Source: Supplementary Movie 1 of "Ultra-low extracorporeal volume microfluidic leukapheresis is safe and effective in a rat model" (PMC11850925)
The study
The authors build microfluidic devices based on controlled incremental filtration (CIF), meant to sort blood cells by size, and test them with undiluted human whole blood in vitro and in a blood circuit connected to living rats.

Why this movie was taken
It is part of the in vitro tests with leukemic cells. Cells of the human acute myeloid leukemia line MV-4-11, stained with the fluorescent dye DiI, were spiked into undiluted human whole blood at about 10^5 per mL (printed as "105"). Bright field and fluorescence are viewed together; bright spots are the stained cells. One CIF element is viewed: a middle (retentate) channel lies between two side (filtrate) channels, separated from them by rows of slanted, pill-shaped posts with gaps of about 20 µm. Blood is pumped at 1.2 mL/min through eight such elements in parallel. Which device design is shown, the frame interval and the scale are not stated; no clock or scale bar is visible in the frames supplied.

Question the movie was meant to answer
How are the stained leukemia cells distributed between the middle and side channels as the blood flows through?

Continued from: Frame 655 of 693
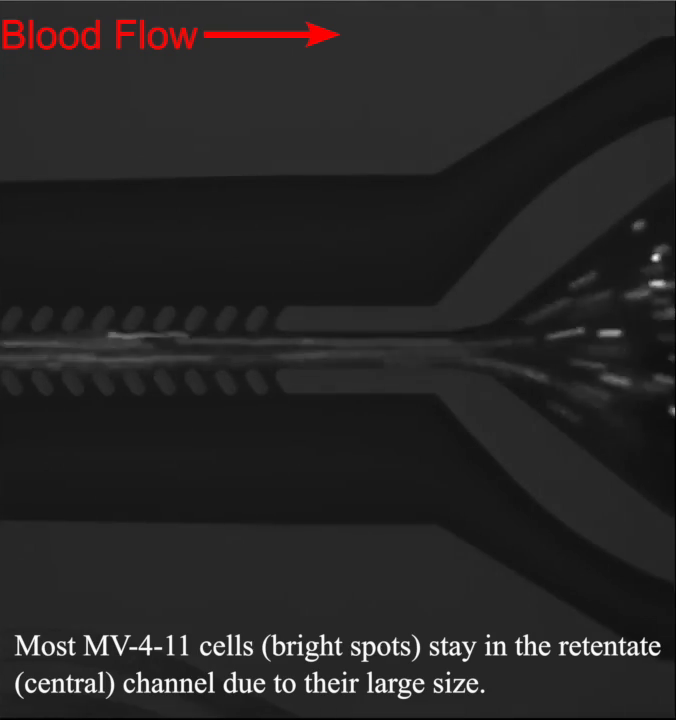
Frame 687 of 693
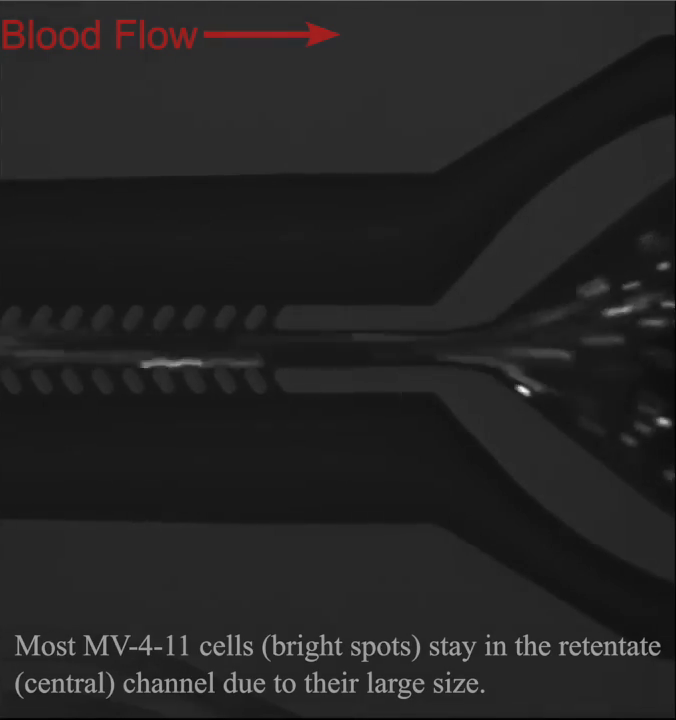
The retentate is still collecting nearly all the visible MV-4-11 cells as the movie ends. A bright cell beside one post row follows a wavy path about two posts long without being drawn out. Partway through, another streak runs along the solid wall beyond the last gap, so that cell has escaped withdrawal. A compact, very bright cell now lies against the outlet wall just past the neck, probably slow in wall drag. The other cells fan across the outlet in shifting groups, with no build-up.

Low-level leakage goes on: near frame 663 a long streak spans the whole post section about two thirds of the way across one filtrate channel and turns into its exit. Both filtrate channels are otherwise dark, probably because they are full of light-absorbing red cells, as clear channels darken when blood enters them in the authors' companion movie. That fits red cells and plasma leaving while most blasts stay.

Overall, the movie supports strong but incomplete retention. It cannot give a recovery figure, because fast or dim escapees may be missed, nor separate size from stiffness as the cause.

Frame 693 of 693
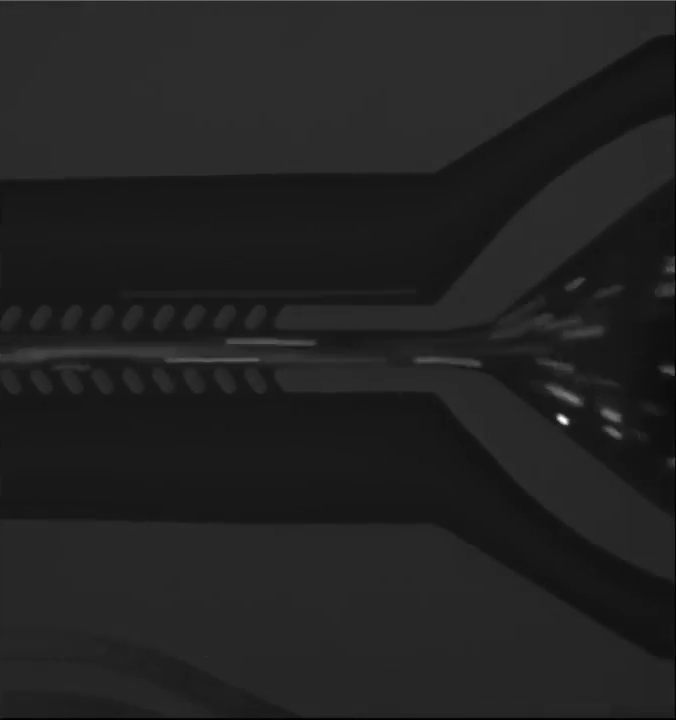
The retentate carries nearly all the visible MV-4-11 cells to the end, and one more escapee is clear. A faint streak in one filtrate channel, just outside the post row, is followed by another, about ten posts long, starting where the first ended. This is one stained particle travelling downstream, on nearly the same path as the brightest escapee near frame 251. It moves about three times faster than two bright cells beside the posts in the retentate, whose successive streaks also join end to end. Speed spreads its light: summed along the streak, the light is about that of a typical retentate cell, so this is probably an intact stained cell, though a dye-bearing fragment cannot be excluded. It must have crossed upstream, unseen. The other filtrate channel shows a much weaker, broken trace.

On the opposite row, a faint signal bends toward a gap mouth, but its fate is not shown. The compact bright cell by the outlet wall creeps at a nearly constant pace, fitting wall drag without firm adhesion.

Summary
The CIF element divides undiluted blood by withdrawing a thin layer of fluid through each post gap. Cells whose centres lie beyond that layer continue in the retentate. Times are frame numbers, because the frame interval is unknown and the footage probably skips time (for example just after frame 475). Flow was established by frame 1 and sorting looked broadly steady to frame 693. Throughout, nearly all visible MV-4-11 cells travelled between the posts, passed the neck and fanned into the retentate outlet. The cells most exposed to loss, beside the posts, dipped toward successive gaps yet stayed in (frames 11, 93–99, 171, 445–449, 465). A low-level leak ran alongside: about 40 faint, fast streaks crossed the filtrate over the whole movie, in both channels but roughly three-quarters of them in one. The clearest are near frames 59, 93, 131, 143, 251, 333, 465, 663 and 693. Cells near the outlet walls crept while others overtook them, without visible arrest, build-up or clogging. Red cells and plasma were not resolved individually; the dark filtrate suggests that it is full of red cells.

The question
The stained leukemia cells are distributed very unequally: nearly all those visible stay in the middle channel, and a small but recurrent minority of stained particles travels in the side channels. The movie answers this clearly in direction but only partly in amount. Frames 1, 171, 459 and 479 show retention, with about ten stained cells between the posts at any moment, judged from summed light. Frames 93–95, 251–253 and 691–693 best show leakage: each streak starts where the previous one ended, and the first two bend into a filtrate exit. No crossing was seen. Fast, dim or red-cell-hidden escapees, and ones erased by video compression in the dark side channels, may be missed, so 40 is a lower bound and no recovery figure follows. The authors' caption credits large size; that fits the filtration principle, but no smaller stained cells are shown for comparison, so size and stiffness remain unseparated.

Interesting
1. The escapees may be a smaller or softer subset of MV-4-11 cells, cells knocked outward by red cells, or shed dye and debris. I am confident that stained particles leak, and fairly confident that the brightest are whole cells, because their light summed along the streak matches that of retentate cells. Red-cell crowding is plausible: in a related CIF device, white-cell removal exceeded 85% at 10% hematocrit but was about 57% at 20% [PMC9376077]. Collecting both outputs at several hematocrits and measuring size, viability, nuclear stain and deformability would test this.

2. Cells sometimes exit in two wall-side lanes (frames 259, 479), which may reflect red-cell-driven margination, known in microchannels just past expansions [PMC2740820]. My confidence is low, because slow wall cells look brighter and cells also fill the midline. Short-exposure, depth-resolved tracking at several hematocrits, with a cell-free buffer control, would test it.

3. A branched signal moving as one unit (frame 171) and close pairs in the outlet (frames 459, 655) may be small clumps, which should be retained more readily than single cells. My confidence is low; overlap or neighbours in slow flow look alike, and a trio separated after frame 459. High-speed imaging of two-colour cell mixtures and counting clumps before and after the device would distinguish these.

